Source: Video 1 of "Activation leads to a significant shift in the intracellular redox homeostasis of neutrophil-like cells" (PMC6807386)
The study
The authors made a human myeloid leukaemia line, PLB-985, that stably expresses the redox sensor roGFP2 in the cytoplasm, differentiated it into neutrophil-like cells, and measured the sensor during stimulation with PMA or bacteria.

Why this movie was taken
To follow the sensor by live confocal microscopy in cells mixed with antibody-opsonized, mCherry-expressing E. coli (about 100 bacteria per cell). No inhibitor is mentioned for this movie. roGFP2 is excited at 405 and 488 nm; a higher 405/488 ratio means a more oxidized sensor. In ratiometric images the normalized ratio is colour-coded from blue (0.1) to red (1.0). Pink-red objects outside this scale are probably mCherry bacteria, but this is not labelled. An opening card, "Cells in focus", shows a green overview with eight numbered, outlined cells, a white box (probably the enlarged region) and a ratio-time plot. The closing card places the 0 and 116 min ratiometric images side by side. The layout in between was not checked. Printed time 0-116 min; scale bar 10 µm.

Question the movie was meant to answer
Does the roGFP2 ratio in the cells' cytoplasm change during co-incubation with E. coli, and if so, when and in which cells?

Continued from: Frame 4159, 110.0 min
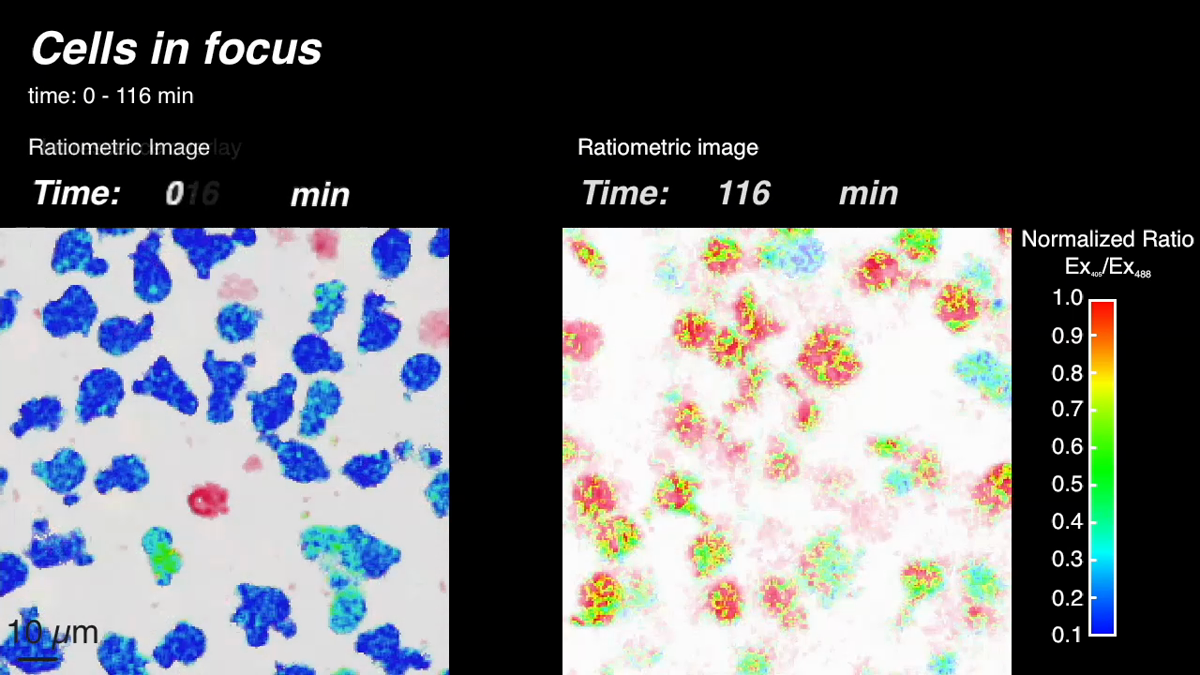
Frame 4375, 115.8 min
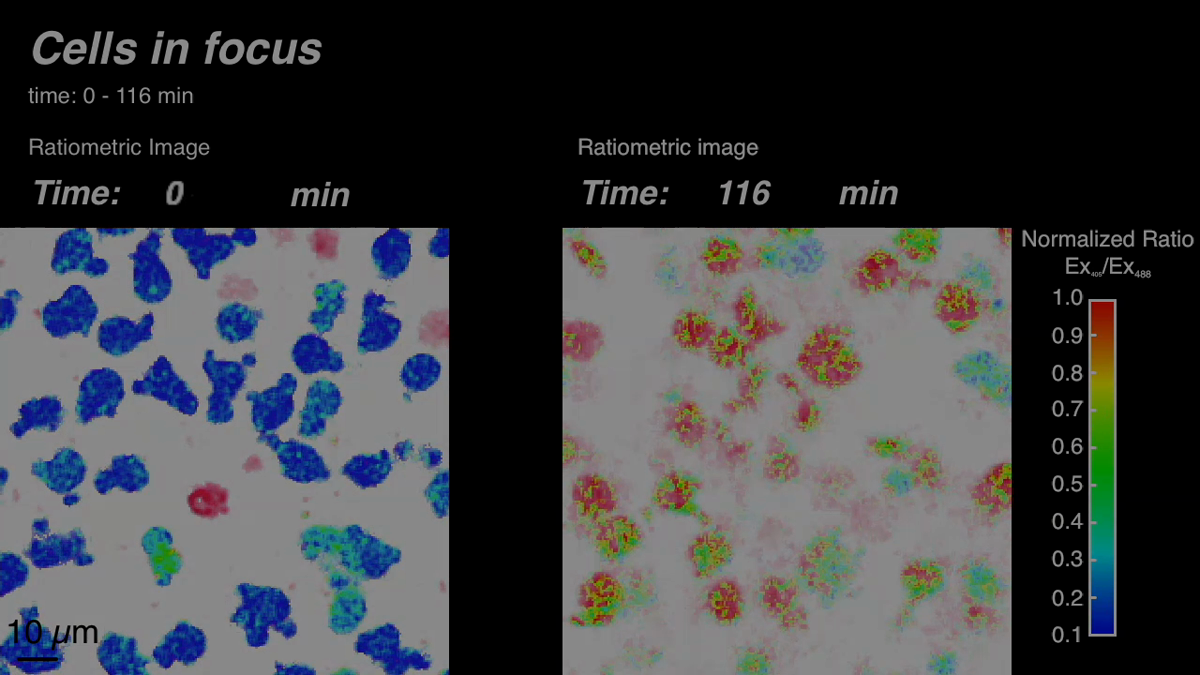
The cells did nothing new: both maps are stills, and their uniform darkening is the movie fading out, not loss of roGFP2 signal or a redox change.

The movie's answer therefore stands. Most cells kept their cytoplasm reduced for roughly the first 13 min, oxidized at different times over the next hour, and showed no population-wide recovery by 116 min. That delay and spread fit cells taking up E. coli at different times, with NOX2-derived oxidants then probably outpacing NADPH-dependent glutathione recycling. The cells near 0.2-0.3 at the upper and right edges of the final map, close to strongly oxidized ones, still favour a trigger within each cell over a shared extracellular oxidant.

Three things remain unproven here: that NOX2 is the source, that overlapping bacteria are inside phagosomes, and whether the plateau reflects balanced redox fluxes, exhausted reducing capacity or a nearly saturated sensor.

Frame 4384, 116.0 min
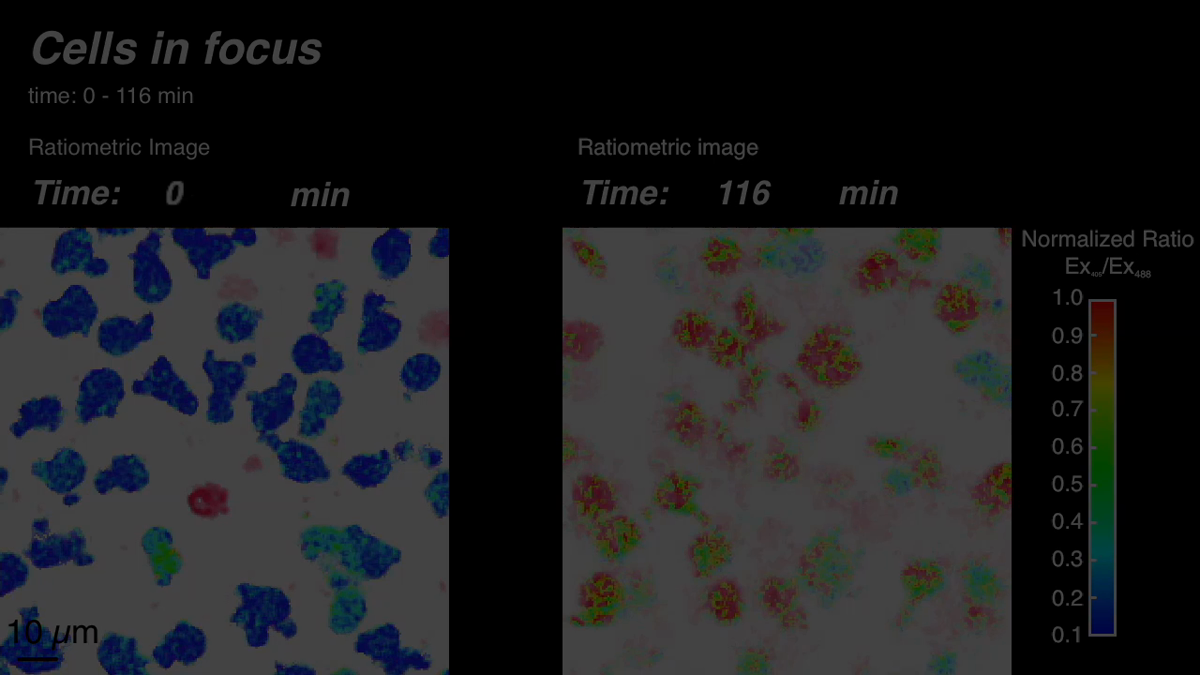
The cells did nothing new here: the same 0 and 116 min stills simply darken further as the movie fades out, with every cell keeping its outline and its place on the ratio scale. This says nothing more about glutathione recycling or oxidant production, and the conclusion is unchanged. Most of the cytoplasm in this population went from strongly reduced to substantially oxidized during co-incubation with E. coli, while a reduced minority remained. Because cells moved in and out of the focal plane, the two maps compare populations and not the same individuals before and after.

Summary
Glutathione, glutaredoxin and NADPH normally keep the cytoplasm of these neutrophil-like cells reduced. In neutrophils, opsonized bacteria trigger phagocytosis and NOX2, which spends NADPH to make superoxide. roGFP2 reports whether the cytoplasm stays reduced. On the printed clock, most cells read 0.1-0.2 for about 13 min while crawling, even where probable bacteria overlapped them; one cell near the upper edge was already at about 0.8 by 7-8 min. The typical cell then reached about 0.3 at 20 min, 0.4 at 28 min, 0.65 at 42 min and 0.8 by 50-60 min, with single cells switching within minutes. The population stayed high to 116 min without general recovery, while a reduced minority remained, including one large cell near 0.2. The staggered rise fits bacterial uptake at different times, with oxidants probably outpacing reduction; related work reports that this cytosolic oxidation needs active NADPH oxidase but not myeloperoxidase (PMC7873122). Dim sensor signal makes the highest values noisy; bacterial mCherry does not explain them. The plateau could reflect balanced fluxes, exhausted reducing capacity or a saturated sensor.

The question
Yes: the ratio rises in most cells during co-incubation, mainly between about 15 and 60 min, at different times in different cells. The movie answers "whether" clearly and "when" well for the population. The 3.63 min frame shows mostly reduced cells, 43.29 min a mixture with oxidized cells often carrying bacteria, and 109.34 min and the closing pair a largely oxidized population. "Which cells" is answered only partly. One central cell can be followed from about 0.5 at 22 min to 0.85 at 26.7 min, with bacteria at its edge, and high ratios tend to accompany bacterial load. But cells cross the focal plane, uptake is unproven and few onsets can be followed. The authors' plot supplies eight single-cell traces. With no bacteria-free or inhibitor control here, the movie alone does not prove the cause.

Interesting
1. A large cell, traceable from about 12 to 110 min, stays reduced while touching oxidized neighbours, with little bacterial signal on it. This suggests a trigger within each cell; poor differentiation or low NOX2 could also explain it, since undifferentiated PLB-985 cells take up far fewer bacteria (PMC5839695). Confidence is moderate. Test with differentiation markers, phagocytosis blockade and NOX2-deficient cells mixed with competent ones.

2. That cell widens from roughly 14 to 19 µm between 43 and 109 min as its sensor dims about ninefold, then disappears within about half a minute near 110 min. Dilution by swelling would account for only about 2.5-fold, and another reduced cell at 91 min is about five times brighter, so bleaching during its long stay in focus, leakage or focus change must add to it. It may be swelling, dying and finally rupturing, or it may have left the plane. Confidence is low. Test with z-stacks, a volume dye and a membrane-integrity dye.

3. An oxidized, bacteria-loaded cell apparently draws out from compact at about 73 min to a thin arc of at least 20 µm by 75-76 min, so motility may survive cytoplasmic oxidation, while most late cells look compact. Confidence is low to moderate, since two cells could be overlapping. Test by tracking cells in 3D with actin and viability reporters, comparing speed and shape with ratio and bacterial load.

